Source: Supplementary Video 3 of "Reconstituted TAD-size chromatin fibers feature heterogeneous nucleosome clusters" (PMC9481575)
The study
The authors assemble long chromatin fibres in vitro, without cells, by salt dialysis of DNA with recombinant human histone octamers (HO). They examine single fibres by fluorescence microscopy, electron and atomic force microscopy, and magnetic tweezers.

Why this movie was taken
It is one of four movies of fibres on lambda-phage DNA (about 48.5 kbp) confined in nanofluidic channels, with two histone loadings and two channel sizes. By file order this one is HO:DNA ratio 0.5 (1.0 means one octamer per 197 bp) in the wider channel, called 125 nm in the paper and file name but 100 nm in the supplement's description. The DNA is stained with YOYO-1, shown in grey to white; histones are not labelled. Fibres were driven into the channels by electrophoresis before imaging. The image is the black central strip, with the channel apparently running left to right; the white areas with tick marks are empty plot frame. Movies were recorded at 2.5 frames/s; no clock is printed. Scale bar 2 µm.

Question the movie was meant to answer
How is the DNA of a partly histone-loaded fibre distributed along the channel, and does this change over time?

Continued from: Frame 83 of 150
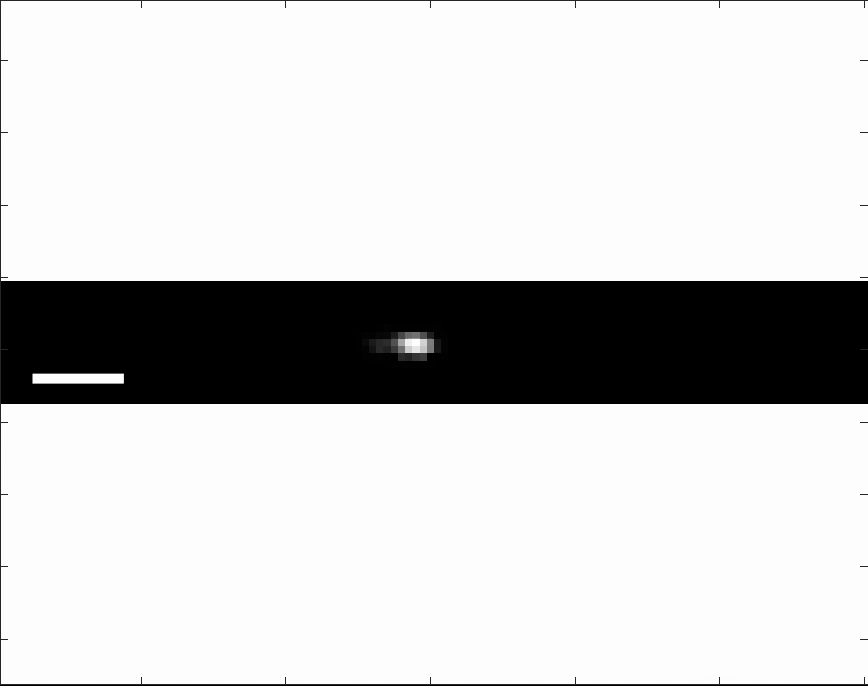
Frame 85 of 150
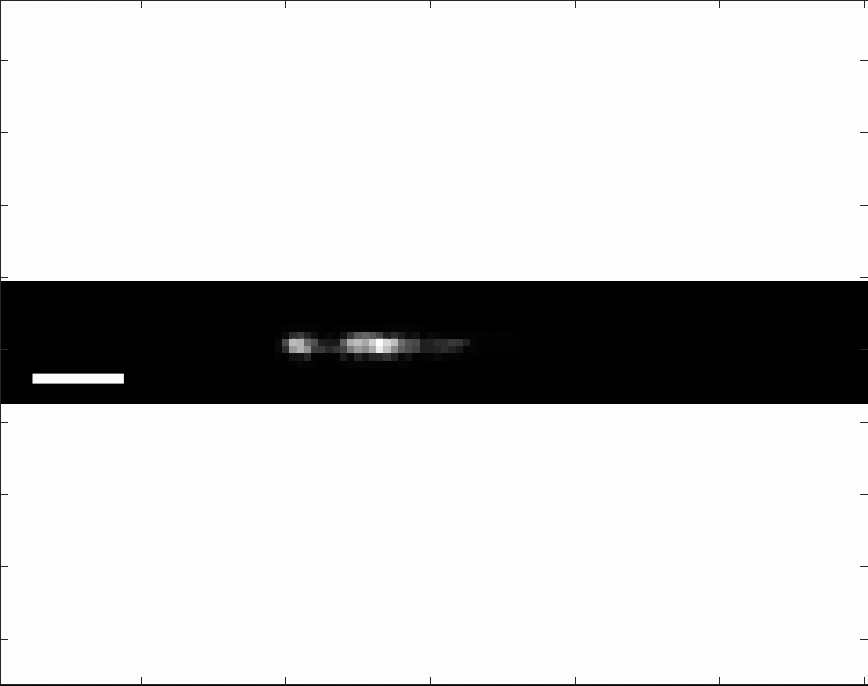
The fibre lets go of its latest collapse within 0.8 s and spreads its DNA to both sides. In the first 0.4 s the focus stays put while DNA extends from it toward the patch, which reappears about 2.5 µm away. In the next 0.4 s the focus gives way to a broader maximum about 0.9 µm closer to the patch, and a dim tail extends on the opposite side. Continuous YOYO-1 signal now runs through patch, body and tail over about 4 µm, with fainter signal beyond.

The bridged gap again favours one connected fibre, though a fragment touching the body could look alike. The patch returned near where it had faded, so it was probably hidden below the display cutoff beside the bright focus, and I likely overstated the last shortening. Nucleosome contacts in the focus probably broke and freed slack both ways, although a thermal density fluctuation could contribute. The opposite tail also suggests that the earlier faint signal on that side was a stretched fibre end.

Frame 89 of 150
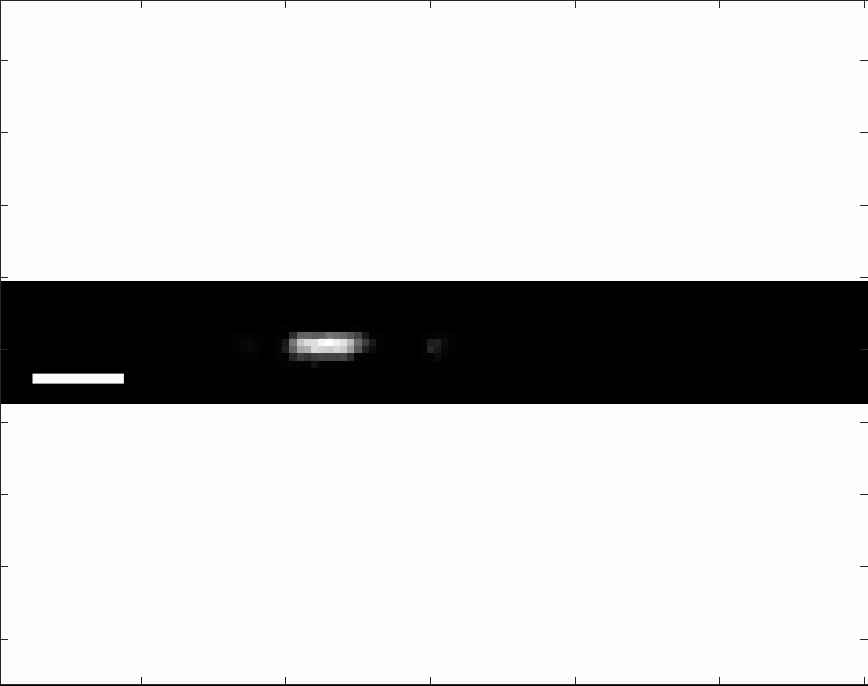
The fibre extends on both sides to about 7 µm within 0.8 s, its longest visible span, then draws most visible DNA back into a body of about 2 µm within another 0.8 s. A second patch first shows about 1.6 µm outside the end patch as that patch dims, and the end patch then spreads into a faint tail. The second patch stands where the outer patch stood several seconds earlier, so it is probably DNA showing again at that place and need not have split from the end patch. Another patch appears nearly 3 µm beyond the focus on the opposite side.

During recovery, the body broadens and its densest packing shifts about 1 µm toward the original patch side. The outer patches vanish or drop below view, leaving a small spot nearer the body on the far side. Thermal motion probably pulls out nucleosome-poor linkers, followed by recoil and renewed nucleosome contacts. My earlier spans of 3–4 µm probably missed dim ends.

Patches that return to the same places suggest separate nucleosome clusters on one slowly moving fibre, or places in the channel where DNA tends to gather. However, dark gaps and micrometre-scale changes between frames also fit mobile fragments from YOYO-1-induced breaks.

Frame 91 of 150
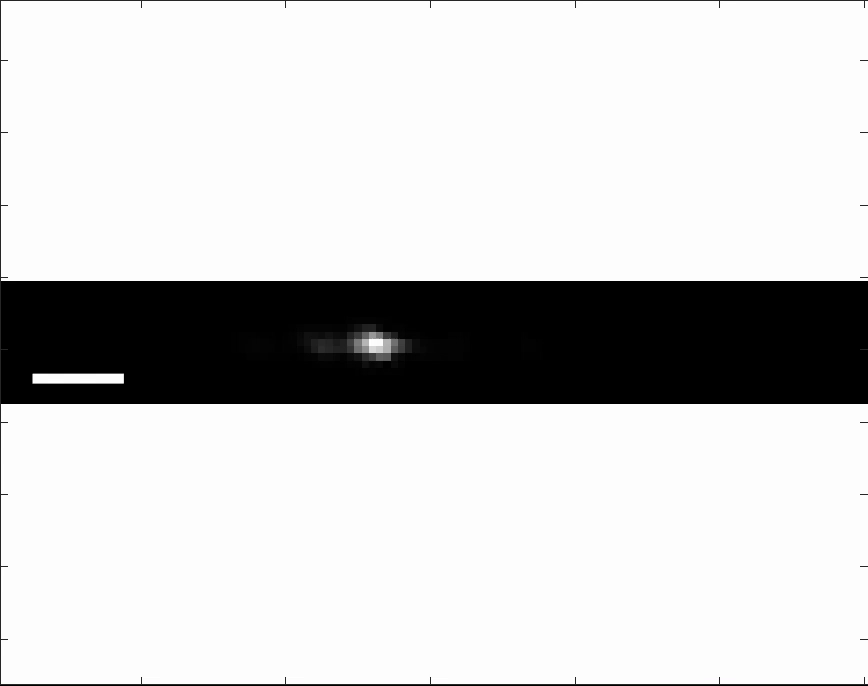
The fibre shifts its DNA toward the side of the small spot and collapses again within 0.8 s. In the first 0.4 s the body stretches to about 2.3 µm, with its trailing edge almost still, and a new maximum forms at the leading end, about 1 µm from the old one. The new focus then stays put and tightens to under 1 µm, while the former body is reduced to a dim patch about 1.1 µm behind it. Stretching before condensing suggests that a thermal fluctuation brought DNA together at the leading end, where nucleosome contacts probably captured it and reeled in slack. Density fluctuation alone remains possible.

The small spot fades as very faint DNA signal appears up to 3.4 µm beyond the focus, so that DNA may have spread out or partly joined the body. Faint signal also persists behind the body, giving a span of about 6 µm. The outer signal held its position as the focus tightened, which suggests internal redistribution of DNA with extended ends, though fragments remain possible.

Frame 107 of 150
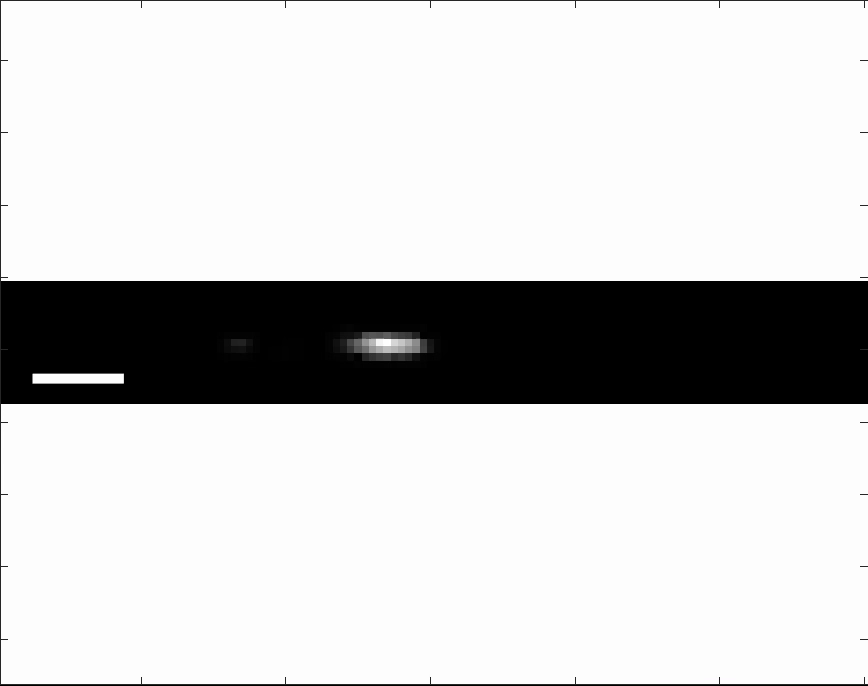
The fibre gathers its DNA into one compact body, releases it over several seconds, then contracts again. Over the first 2 s the dim patch left behind merges into the body or drops from view, and the focus moves about 0.8 µm away from that side. The body then holds at about 1.6 µm for 1.2 s, probably through nucleosome contacts, while an outlying patch reappears about 4.3 µm from its focus, again within about 0.3 µm of its earlier place.

Release sends DNA toward that patch. The body splits into two maxima about 1.1 µm apart, then spreads to over 3 µm as the region between them fills, with faint signal on both sides. Contacts probably break and free slack, although thermal density fluctuations could suffice.

Within the last 1.2 s the body shortens to about 2 µm with fairly even packing, so this is a milder contraction than the tight foci. A patch now lies about 1 µm farther in, 3.2 µm from the body's centre. Midway, the outer signal had two parts at once, and only the inner part remained. DNA may therefore have shifted between two dim clusters, so this is not clear evidence that one patch was pulled in behind the body. An independent fragment still fits.

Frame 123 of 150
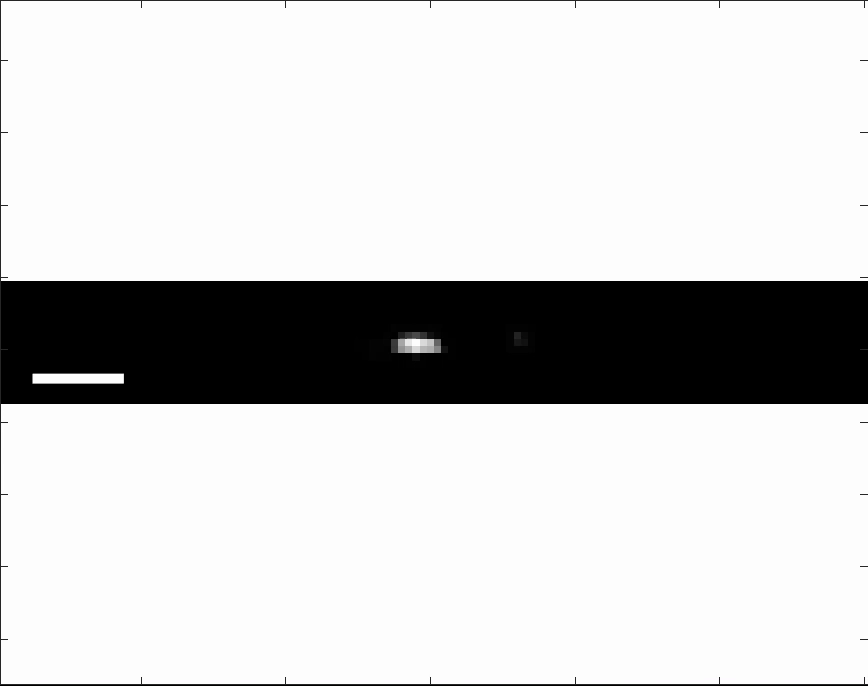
The fibre loosens, stretches out again and then condenses into its tightest visible body of this interval. In the first 1.2 s its body contracts to about 1.6 µm with two maxima, while the patch nearest it shifts in by about 1.3 µm, mostly in one 0.4 s step, and settles where earlier end patches stood. By about 2.8 s the body has lengthened until it joins that patch in continuous YOYO-1 signal, so contacts probably let slack out. By 4.4 s the body is separate again, with two maxima, and a faint patch lies about 2.4 µm farther out. Faint signal had already shown at that outer place while the inner patch was still visible, so this is probably a second cluster and not the inner patch pulled outward; a mobile fragment also fits.

From 5.2 to 6.4 s the body shrinks from about 2 to 1.1 µm, mostly by drawing in its patch-side edge, probably as nucleosome contacts reel in DNA. The fibre's image is narrow across the channel throughout, so dim DNA beyond the body is probably hidden.

On the opposite side, a spot holds within about 0.1 µm from 2 s onward, slightly off the fibre's axis, while the body reorganises. It is therefore probably DNA stuck to the channel wall, either a fragment or a tethered fibre end, or a fixed background speck, which weakens my reading of earlier signal on that side as a freely stretched end.

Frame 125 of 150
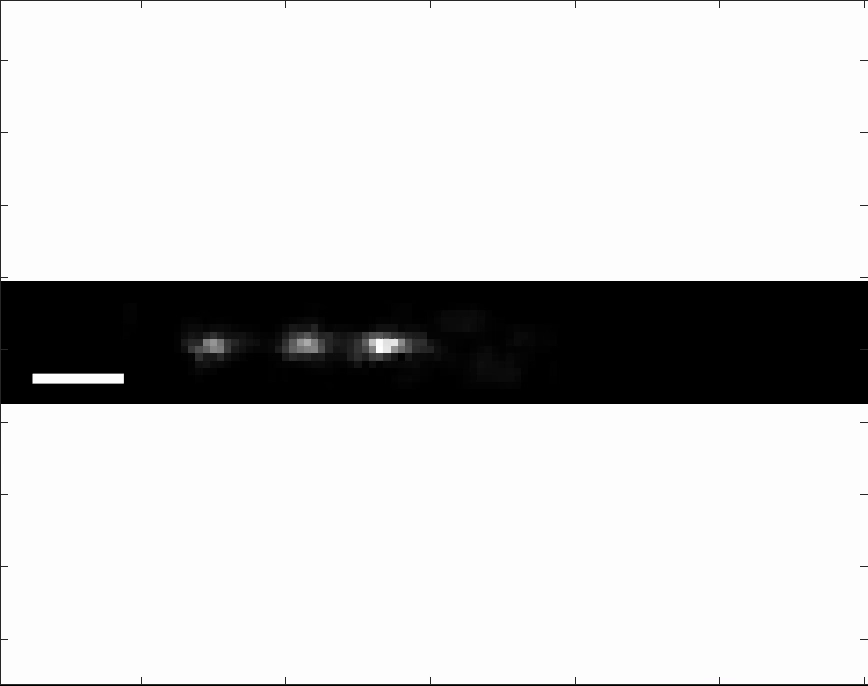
The fibre reverses its tight collapse within 0.8 s and spreads its DNA over about 5.4 µm as three clusters. In the first 0.4 s the body extends about 0.4 µm toward the patch side with its opposite edge fixed, while two patches appear about 2.2 and 4.4 µm from the focus. In the next 0.4 s the focus moves about 0.8 µm toward them, but both patches hold their positions, and faint DNA joins the body to the inner patch. Both stand where patches have repeatedly appeared before, although the body has moved meanwhile.

Contacts in the focus probably break and release slack into nucleosome-poor linkers, leaving the remaining nucleosome clusters as beads. Because the patches keep their places in the channel and do not follow the body, sticky or wider spots in the channel could also gather DNA there. The patches also brighten relative to the focus, which suggests DNA transfer. Signal spreading off the channel axis suggests a lowered display cutoff, however, so they may have been hidden beforehand, and the last collapse was probably overstated. Fragments remain possible.

The steady opposite spot is no longer distinct, which weakens my stuck-DNA interpretation unless it detached or bleached.

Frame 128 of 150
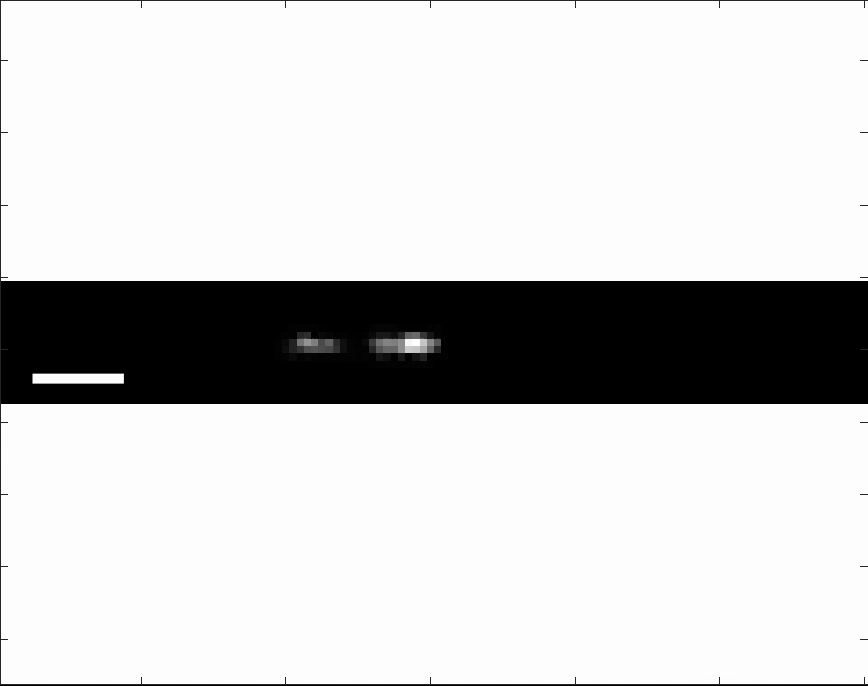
The fibre passes its DNA along the channel, away from the outer patch, and condenses again at the opposite tip. In the first 0.4 s the outer patch dims, and YOYO-1 signal fills the gap of about 1.5 µm between the inner patch and the focus. By 0.8 s the inner patch matches the focus, and a dim shelf of DNA extends about 1 µm beyond it. In the last 0.4 s the densest packing jumps about 0.8 µm toward this shelf, leaving the old focus as a shoulder and a thin gap behind it. The inner patch barely moves, then dims.

Thermal motion probably pushed slack into the tip, where new nucleosome contacts gathered it, though a density fluctuation could suffice. Continuous signal before the split favours a connected fibre over a fragment. The focus re-forming in a formerly dim stretch weakens my picture of fixed nucleosome clusters as beads, although the same place held the focus before the three clusters formed.

The outer patch may have lost DNA, spread out or simply fallen below a rising display cutoff. The haze beside the fibre is no guide to that cutoff, because nearly the same pattern carries over from one frame to the next, as video compression would do.

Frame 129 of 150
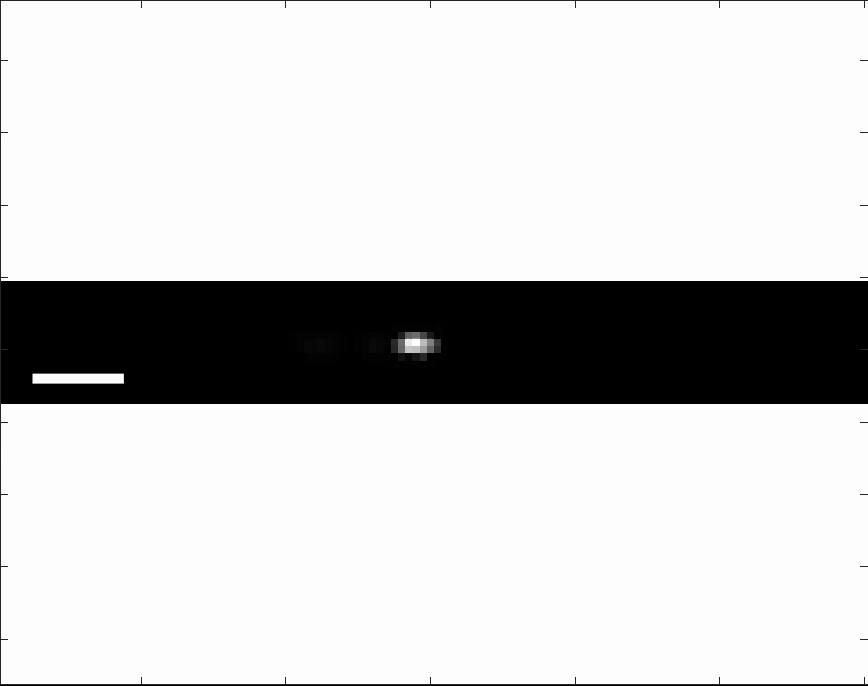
The fibre completes its collapse at the leading tip within 0.4 s, drawing the last substantial DNA out of the shoulder left by the old focus. The body shortens from about 1.6 to 1.0 µm, entirely from its trailing side, while the focus and leading edge stay in place. The tip therefore probably acts as the collecting point, where new nucleosome contacts reel in slack, although a thermal density fluctuation could also concentrate the DNA.

A barely visible remnant of the shoulder lies about 0.9 µm behind the focus, and the inner patch persists about 2.1 µm behind it, scarcely displaced but now only a faint trace. This fits DNA being pulled through a stationary, thinning fibre better than a fragment moving in. Some of the relative dimming may come from rescaling to a brighter focus, but the focus's own dim outer edge is almost unchanged, so a raised display cutoff alone is unlikely to explain it.

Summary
The system is one lambda DNA molecule partly wrapped on histone octamers and spread along a nanochannel, without ATP or remodellers. Thermal motion moves slack DNA along it. Weak nucleosome contacts probably hold some of that slack in transient foci, but no histones are labelled. The fibre began as a dense focus with a dimmer segment, about 3.5 µm long. From about 6 to 22 s it gathered DNA five times into one focus about 1 µm across and released it between, for example to fairly even packing by 12 s. A clear outlying patch first appeared at about 23 s. Around 28 s the densest packing switched ends of the body. Visible DNA spanned about 7 µm near 34 s before contracting by 36 s. Further releases and contractions followed, including three clusters over about 5.4 µm at 49.6 s and a tight tip focus at 51.2 s. The largest shift came after that: from 52.4 s the dense body moved past the tip position it had kept until then, and by 54–55 s three to four clusters spread over about 7 µm, the brightest about 3 µm beyond the former focus. They merged again by about 56 s, and the body drifted back to its old place by 58–60 s.

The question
The DNA is distributed unevenly, and the distribution changes within 0.4–2 s. Frames 1, 31, 76, 91, 129 and 136 show this: a focus with a tail, fairly even packing, a body with a separate patch, single foci with faint DNA beyond, and widely spread clusters. The switch between even packing and a focus is also clear in early frames with a low display cutoff. The movie answers the question only partly. Every frame is rescaled to its own brightest point, and the fibre's width across the channel, which should be fixed by the optics, shrinks in many tight-focus frames and later in the movie. Dim DNA is then hidden, so several of the tightest collapses and vanishing patches are exaggerated. The movie cannot show where histones lie, whether outlying patches belong to the fibre, or whether nucleosome contacts cause the foci.

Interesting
First, foci dissolve within a second or two. Nucleosome stacking contacts in other reconstituted fibres last milliseconds to hundreds of milliseconds (PMC5770380), so many would have to cooperate. Bare DNA in nanochannels also shows bright local folds (PMC3057976), so I am confident of the redistribution but not of the cause. At the same histone ratio in the narrower channel (Supplementary Video 1), visible DNA stays 6.7–8.6 µm long without gathering into one focus, which suggests that looser confinement allows it, though display settings may differ. Bare DNA in the same channel, tailless histones and varied salt, at fixed intensity scaling, would test this.

Second, patches return to nearly the same places in the channel, about 2 µm apart, and do not follow the body; two are sometimes visible together. Foci in the paper's other movies also linger at fixed places. Sticky or wider spots in the channel, a pinned fibre, or clusters at fixed places on a slowly moving fibre could explain this. My confidence in the recurrence is high, in any cause low. Imaging many fibres in one channel, with both DNA ends labelled, would separate these.

Third, outlying patches become substantial after about 23 s although later frames hide more dim DNA. YOYO-1 and light might break DNA, as is known for intercalating dyes (PMC6868158), or loosen nucleosomes. My confidence is low because this is one fibre. Varying dye and light dose on many fibres, with labelled histones, would test it.

